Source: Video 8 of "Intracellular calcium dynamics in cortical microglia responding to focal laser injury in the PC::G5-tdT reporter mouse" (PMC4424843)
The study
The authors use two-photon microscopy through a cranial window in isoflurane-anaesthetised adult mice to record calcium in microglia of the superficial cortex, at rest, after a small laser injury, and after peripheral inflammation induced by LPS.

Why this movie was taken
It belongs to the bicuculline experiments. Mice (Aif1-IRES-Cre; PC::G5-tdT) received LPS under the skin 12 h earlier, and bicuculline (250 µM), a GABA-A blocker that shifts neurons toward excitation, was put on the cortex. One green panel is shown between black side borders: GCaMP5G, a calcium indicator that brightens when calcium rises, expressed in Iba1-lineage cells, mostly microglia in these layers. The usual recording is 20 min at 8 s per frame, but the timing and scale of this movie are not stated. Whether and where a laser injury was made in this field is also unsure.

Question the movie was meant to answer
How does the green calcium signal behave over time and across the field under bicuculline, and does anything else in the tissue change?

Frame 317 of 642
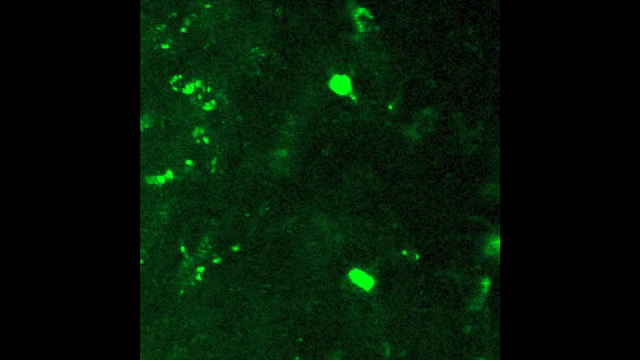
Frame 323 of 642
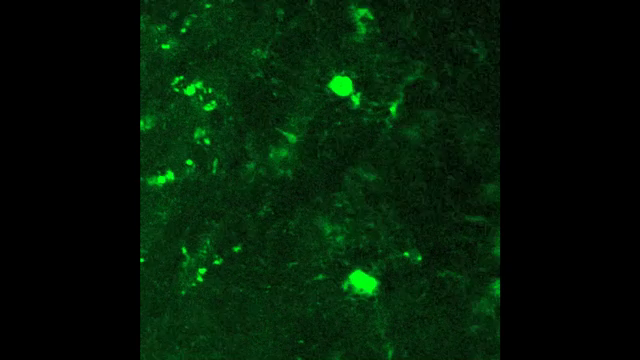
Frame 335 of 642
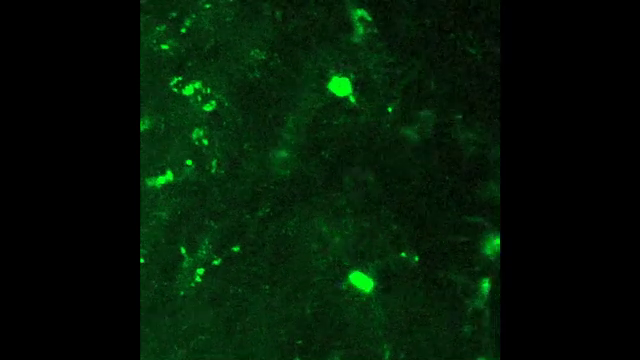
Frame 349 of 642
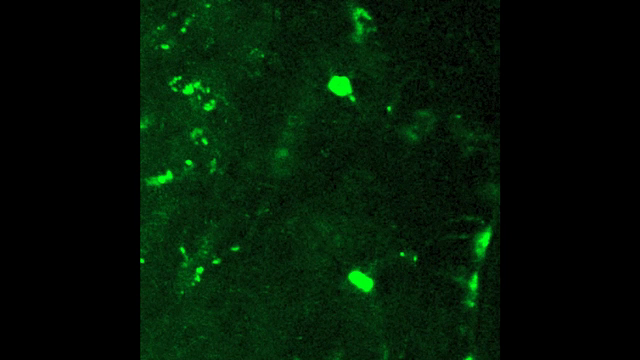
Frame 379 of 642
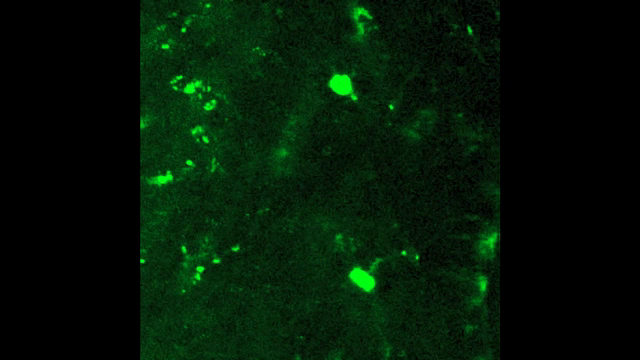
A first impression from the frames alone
One synchronous calcium episode recruits almost all visible microglial arbors and then clears. Seen: at 317 almost no arbors are visible. By 323 the small cell beside the upper lesion shows a long branched process, another process-bearing cell appears next to the patch between the lesions, the lower lesion gains a fringe and the background rises by about a quarter. Most of this is gone by 335. The granular clusters barely change, which argues against gain or focus. Established: topical bicuculline can evoke seizures and spreading depolarization, and LPS with bicuculline is reported to synchronize microglial transients. Inference: a tissue-wide neuronal or depolarization event releases ATP or glutamate onto the microglia. Part of the diffuse glow could instead be flavoprotein autofluorescence or reporter in out-of-focus cells.

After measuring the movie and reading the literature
Published microglial calcium wave crosses as moving front
Ten minutes into the recording a single calcium wave enters from the lower right, lights microglial branches and a faint background glow over most of the field within about two scans, and fades in about half a minute; the authors had already described this wave, and only its slanted leading edge, seen once, is extra.

About ten minutes into this bicuculline recording, microglial branches that had been dark light up and then fade. This is one event in one movie. After registration, branch pixels go from 56 to 110 grey levels between frames 317 and 323 and are at 65 by 335; branch-free background rises 13% on the left and 33% on the right and clears more slowly; the granular clusters stay near 146. Nothing else in the movie compares: newly bright area is 1,823 px against a median of 27 and 738 for the next event.

Two words of the finding need narrowing. 'Almost all' cannot be counted, because no red channel shows the dark microglia. 'Synchronous' is wrong at the scale of one scan. In frame 319 a sharp slanted edge crosses the image: below it the glow and a fine branched cell are bright, above it nothing has changed. The edge is present in 10 of 10 column strips, slope -0.39 (95% -0.50 to -0.31), and absent just before. One scan later the upper branches light while the lower-right ones dim.

What drives the wave is untested: there is no electrical recording, tdTomato channel, vehicle or receptor block here. Because the microscope scans line by line, a slanted edge means arrival times differ across the field. Assuming a flat front, a 217 um field and 6-8 s scans, 28-150 um/s fits, overlapping spreading depolarization and below a published seizure speed. Several results speak against leaning on this. The edge is curved. Only 1 of 3 waves measured is clearly slanted; both Video6 waves are near-horizontal or unresolved and come about 160 s apart. Bicuculline led to spreading depolarization in only 9% of mice in one study. The tissue also shifted by 1.5 px, and in Video6 the red background rose about a tenth with the green, so some of the glow may be bleed-through or focus. I put an epileptiform discharge at about 0.45 and spreading depolarization at about 0.3. The glow may be fine microglial branches, dendrites of labelled deep neurons, or autofluorescence.

The wave repeats in 1 of 4 movies opened, Video6. Video2 and Video5 show no such step, and Video7 is spoiled by movement.

The authors took this movie to show the event. Their legend notes the wave at 10 min and a capillary expansion at 11 min, and the text and Figure 4C give 9 of 19 bicuculline sessions. Spreading microglial waves are also known after status epilepticus. A stroke paper on microglial waves exists that I could not read. The finding is real and already in the source; the slanted edge and glow are a small addition.

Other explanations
1. Epileptiform discharge (ictal or interictal) exciting microglia, about 0.45. For: bicuculline; authors' reading; 2 of 2 Video6 waves have near-horizontal or unresolved edges, allowing fast spread, and recur about 160 s apart. Against: the slanted edge in Video8; a planar fit gives speeds below the 480 um/s in PMC5550430.
2. Spreading depolarization as carrier, about 0.3. For: the planar fit with an assumed 217 um field and 6-8 s scan allows about 28-150 um/s, 1.7-9 mm/min, overlapping 2-9 mm/min in the PMC5602748 abstract; later vessel change. Against: slanted edge in only 1 of 3 waves measured (Video6 wave 1 slope -0.05, wave 2 interval includes zero), though a vertically moving slow front could also look horizontal; bicuculline gave SD in only 9% of 11 mice; the edge is curved, so the planar fit is rough; background rise is only 13-33%.
3. Movement or focus bringing arbors into plane as the main cause, about 0.1. For: 1.5 px shift. Against: sharp slanted edge, and the larger focus change at 345-373 brings no such arbors.
4. A wave within microglia without a tissue event, about 0.15. Against: glow in arbor-free pixels, though fine out-of-focus microglial processes could give it.
Source of the glow (microglial processes, dendrites of deep labelled neurons, flavoprotein) is untested.

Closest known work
Nearest: PMC4424843 (opened; source), the same event, called a synchronized wave. Left as new: only the order of arrival (one slanted edge) and the background glow.
PMC7402678 (opened in passages): spreading microglial calcium waves in about 10% of sessions after kainate status epilepticus, and it cites the source's bicuculline waves; differs in drug and awake state.
PMC5713335 (opened in passages): review that reuses the LPS+bicuculline synchrony and says in 2017 that nothing was published on microglial calcium in spreading depolarization.
PMC9259539 (opened in passages): review linking spreading depolarization to purinergic microglial calcium; cites Liu et al. 2021 on microglial calcium waves in stroke (PMC7770090, tried, not in the open collection; content unread).
PMC8044138 (opened in passages): bicuculline seizures lead to SD in 9% of mice; no microglia.
PMC5550430 (opened in passages): seizure spread 0.48 mm/s; no microglia.
PMC5602748 (search abstract only): SD 2-9 mm/min.

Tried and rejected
Gain or display change: clusters flat after registration, edge slanted. Duplicated frames: pairs from frame-rate conversion occur throughout and cannot make a slanted edge. Drift: registered traces keep the event. A second field-wide wave: none; the burst at 563 covers 738 px. Speed in Video6: not fixed, wave 1 slope -0.05 (95% -0.07 to -0.03), wave 2 interval includes zero. Edge fit at frame 323: failed, the field was already filled. Background test in Video7: spoiled by motion and a loss of both colours at about 241-261.

